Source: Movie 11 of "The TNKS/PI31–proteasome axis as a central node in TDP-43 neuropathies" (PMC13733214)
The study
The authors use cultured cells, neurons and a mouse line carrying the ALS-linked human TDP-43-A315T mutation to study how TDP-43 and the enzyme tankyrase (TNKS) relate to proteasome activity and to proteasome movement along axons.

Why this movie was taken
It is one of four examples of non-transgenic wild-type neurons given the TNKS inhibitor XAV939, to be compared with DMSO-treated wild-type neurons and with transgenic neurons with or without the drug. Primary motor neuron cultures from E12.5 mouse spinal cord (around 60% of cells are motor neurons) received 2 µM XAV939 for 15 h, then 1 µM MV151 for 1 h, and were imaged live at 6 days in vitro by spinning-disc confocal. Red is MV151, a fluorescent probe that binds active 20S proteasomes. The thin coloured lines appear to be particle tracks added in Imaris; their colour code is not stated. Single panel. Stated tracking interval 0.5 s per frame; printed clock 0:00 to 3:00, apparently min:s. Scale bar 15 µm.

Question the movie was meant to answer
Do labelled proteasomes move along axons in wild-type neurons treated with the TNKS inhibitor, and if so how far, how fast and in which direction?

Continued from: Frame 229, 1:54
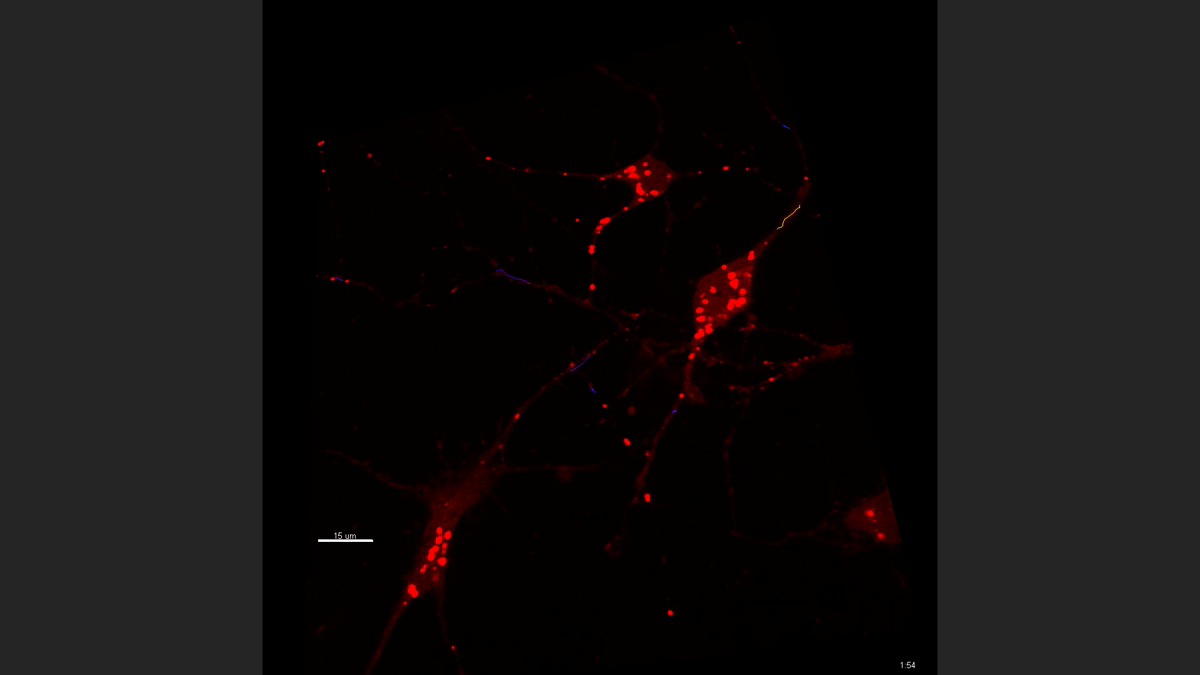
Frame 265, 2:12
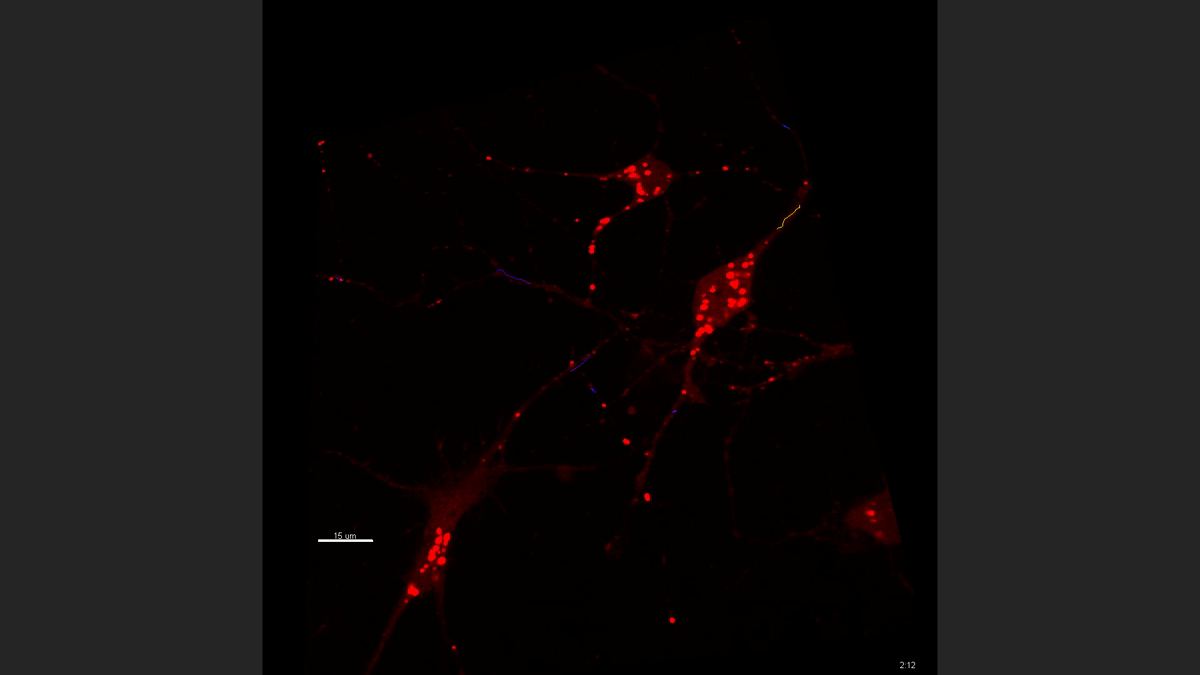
The lower-left neuron brings a carrier home: the faint punctum in its soma covers the last 6-7 µm to the edge of the cluster pool by about 1:59, at over 1 µm/s, and can no longer be told apart from it. It has travelled about 20 µm inward since 1:30, which fits dynein-driven return, though fusion with a cluster cannot be seen.

On the upper-left neurite, one punctum slows while another speeds up, so motor activity is regulated at each carrier rather than switched along the whole process. The long-distance runner creeps only about 2 µm in 18 s, near 0.1 µm/s, and stays separate from the punctum ahead. Its follower starts off as the faint punctum from behind merges with it, covers 4-5 µm in about nine seconds, then almost stops; the newcomer may have supplied the active motor, but one case could be chance.

The bright isolated punctum below the central neuron pauses, then repeats its slow outward creep of about 2 µm. The one beyond the drawn track snaps back about 2 µm within two seconds, then takes about ten to creep out again. Slow pulls and fast returns do little net transport and favour a tether. On the central neuron's upper and lower processes, puncta edge about 1 µm toward the soma.

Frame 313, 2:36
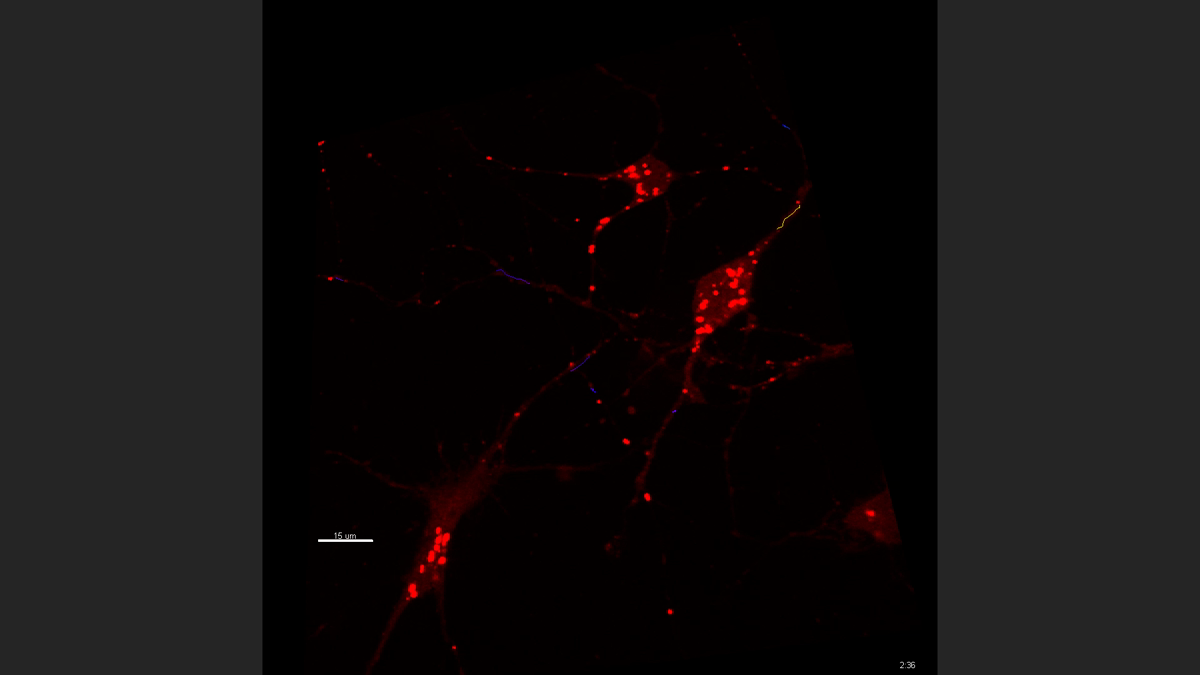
The central neuron is still drawing labelled proteasome carriers toward its soma. The punctum on its upper process, which had almost stopped, covers 5-6 µm further inward. It reaches the stretch where the first inward runner was tracked, so two successive carriers have followed one route in the same direction. If this process is an axon, dynein is the likely motor. From about 2:28, a small punctum parked since the start between the cells also runs 3-4 µm, along a thin process that leads to the central neuron's lower base.

Other carriers again make little net progress. The bright isolated punctum below the central neuron holds its outward position until about 2:19, gives back about 2 µm, mostly within two seconds, then drifts slightly. The one beyond the drawn track snaps back at about 2:13, creeps out again over roughly eight seconds, and snaps back at about 2:32. With earlier snaps near 1:39 and 1:56, the returns now come every 17-19 s, always faster than the outward creep, so a motor repeatedly loading and losing an elastic tether explains them better than two evenly matched motors.

The long-distance runner on the upper-left neurite takes a last 2 µm step at about 2:16, meets the punctum ahead and stays with it as one spot. The stalled runner and main somatic clusters of the lower-left neuron hold position.

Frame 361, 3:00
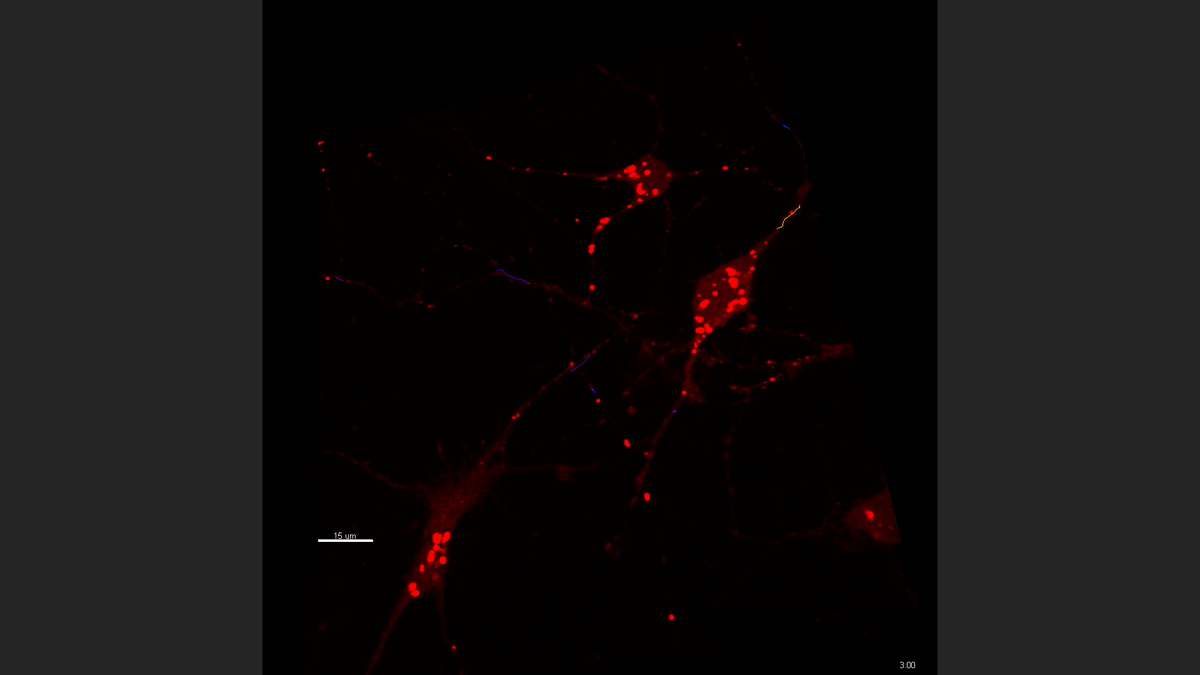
The neurons end the recording with most labelled proteasomes parked and a few still travelling. On the upper-left neurite, the spot formed when the long-distance runner met the punctum ahead separates again at about 2:50, and one of the two moves on about 4 µm to the field edge by 2:57, so that meeting was not the end of the line for both. The small punctum heading for the central neuron's lower base goes another 4-5 µm with one pause. On that cell's upper process, the inward punctum advances about 3 µm along the earlier runner's route, averaging little over 0.1 µm/s. The bright isolated punctum below it rests for about 12 s, then creeps 1.5-2 µm outward, repeating its bounded excursions. The lower-left neuron's former runner and most somatic clusters hold position.

Over three minutes, then, proteasomes labelled while active did travel in wild-type neurons under XAV939: in both directions relative to identified somas, at up to a little over 1 µm/s, and for more than 50 µm in the longest run. Those carriers were few, and axon identity was unmarked. Whether TNKS inhibition changed their number or pace needs the DMSO cultures.

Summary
These wild-type neurons hold MV151-labelled proteasomes as a diffuse somatic pool, large clusters in the somas and neurite bases, and small puncta along neurites. Most stay put for three minutes, while a few carriers travel in runs and pauses that suit microtubule motors. The upper-left neurite's carrier keeps one heading from 0:00 to about 2:17, covering more than 50 µm at speeds from about 0.1 to 1 µm/s. On the way it pairs with one punctum (0:12-0:37), overtakes another (0:50) and meets a third, from which one carrier moves on at 2:50. The lower-left neuron sends one punctum outward by 0:18, and between 1:30 and 1:59 one travels about 20 µm inward to the edge of its somatic clusters. On the central neuron's upper process, one punctum moves inward, pauses for half a minute and reaches the base clusters by about 1:11; another covers roughly 25 µm inward between 0:30 and 3:00. Clusters in the central soma themselves shift by up to 4-5 µm. Two puncta shuttle over about 2 µm, creeping out and snapping back. Neighbours pause and restart at different times, so motion is probably controlled at each carrier, through motor engagement or tethering. Dynein and kinesin are likely motors but were not labelled.

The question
Partly answered. Labelled proteasomes do move in neurites of XAV939-treated wild-type neurons. The frames from 0:00 to 2:12 show the longest run, about 55 µm at 0.4 µm/s on average and up to about 1 µm/s. Its parent cell is unknown, but it heads past a fork into a thinner branch and away from all the visible somas, so it is probably outward. The frames from 0:10 to 3:00 show inward travel toward the central soma and from 1:30 to 1:59 into the lower-left soma, briefly above 1 µm/s; those from 0:00 to 0:18 show shorter outward travel. The field is displayed obliquely, so distances are approximate, and identities after meetings are inferred. Two of the DMSO wild-type movies also show runs of tens of micrometres in opposite directions among many parked puncta, so transport is not peculiar to the drug. One field cannot show whether TNKS inhibition changed its amount or pace; that needs counts across all the cultures. Axons were unmarked.

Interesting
1. The upper-left carriers meet, travel together, pass and part (0:12, 0:37, 0:50, 2:16, 2:50), and a stalled one set off as another caught up (1:54). Contact might let carriers share motors. The meetings are fairly certain; motor sharing is low confidence, from one case. Test with two-colour labelling of carriers and motors, comparing restarts after contact with those without.

2. Two bounded puncta repeatedly creep out about 2 µm at up to about 0.6 µm/s and snap back at 1-1.7 µm/s (0:57-2:32 and 1:36-2:20). Slow loading and fast recoil suggest a motor pulling against an elastic tether. The asymmetry is well measured; its cause is not. Test with faster imaging, actin or microtubule disruption, and acute dynein or kinesin inhibition.

3. Inward carriers reached the clusters at the central neuron's upper base (1:11) and in the lower-left soma (1:59). This could be retrograde return of proteasomes, perhaps on autophagosomes or late endosomes bound for degradation. Arrival at the cluster edge is fairly certain, but fusion was not seen. Test with LAMP1 and LC3 markers, a tagged proteasome subunit and an axon marker.

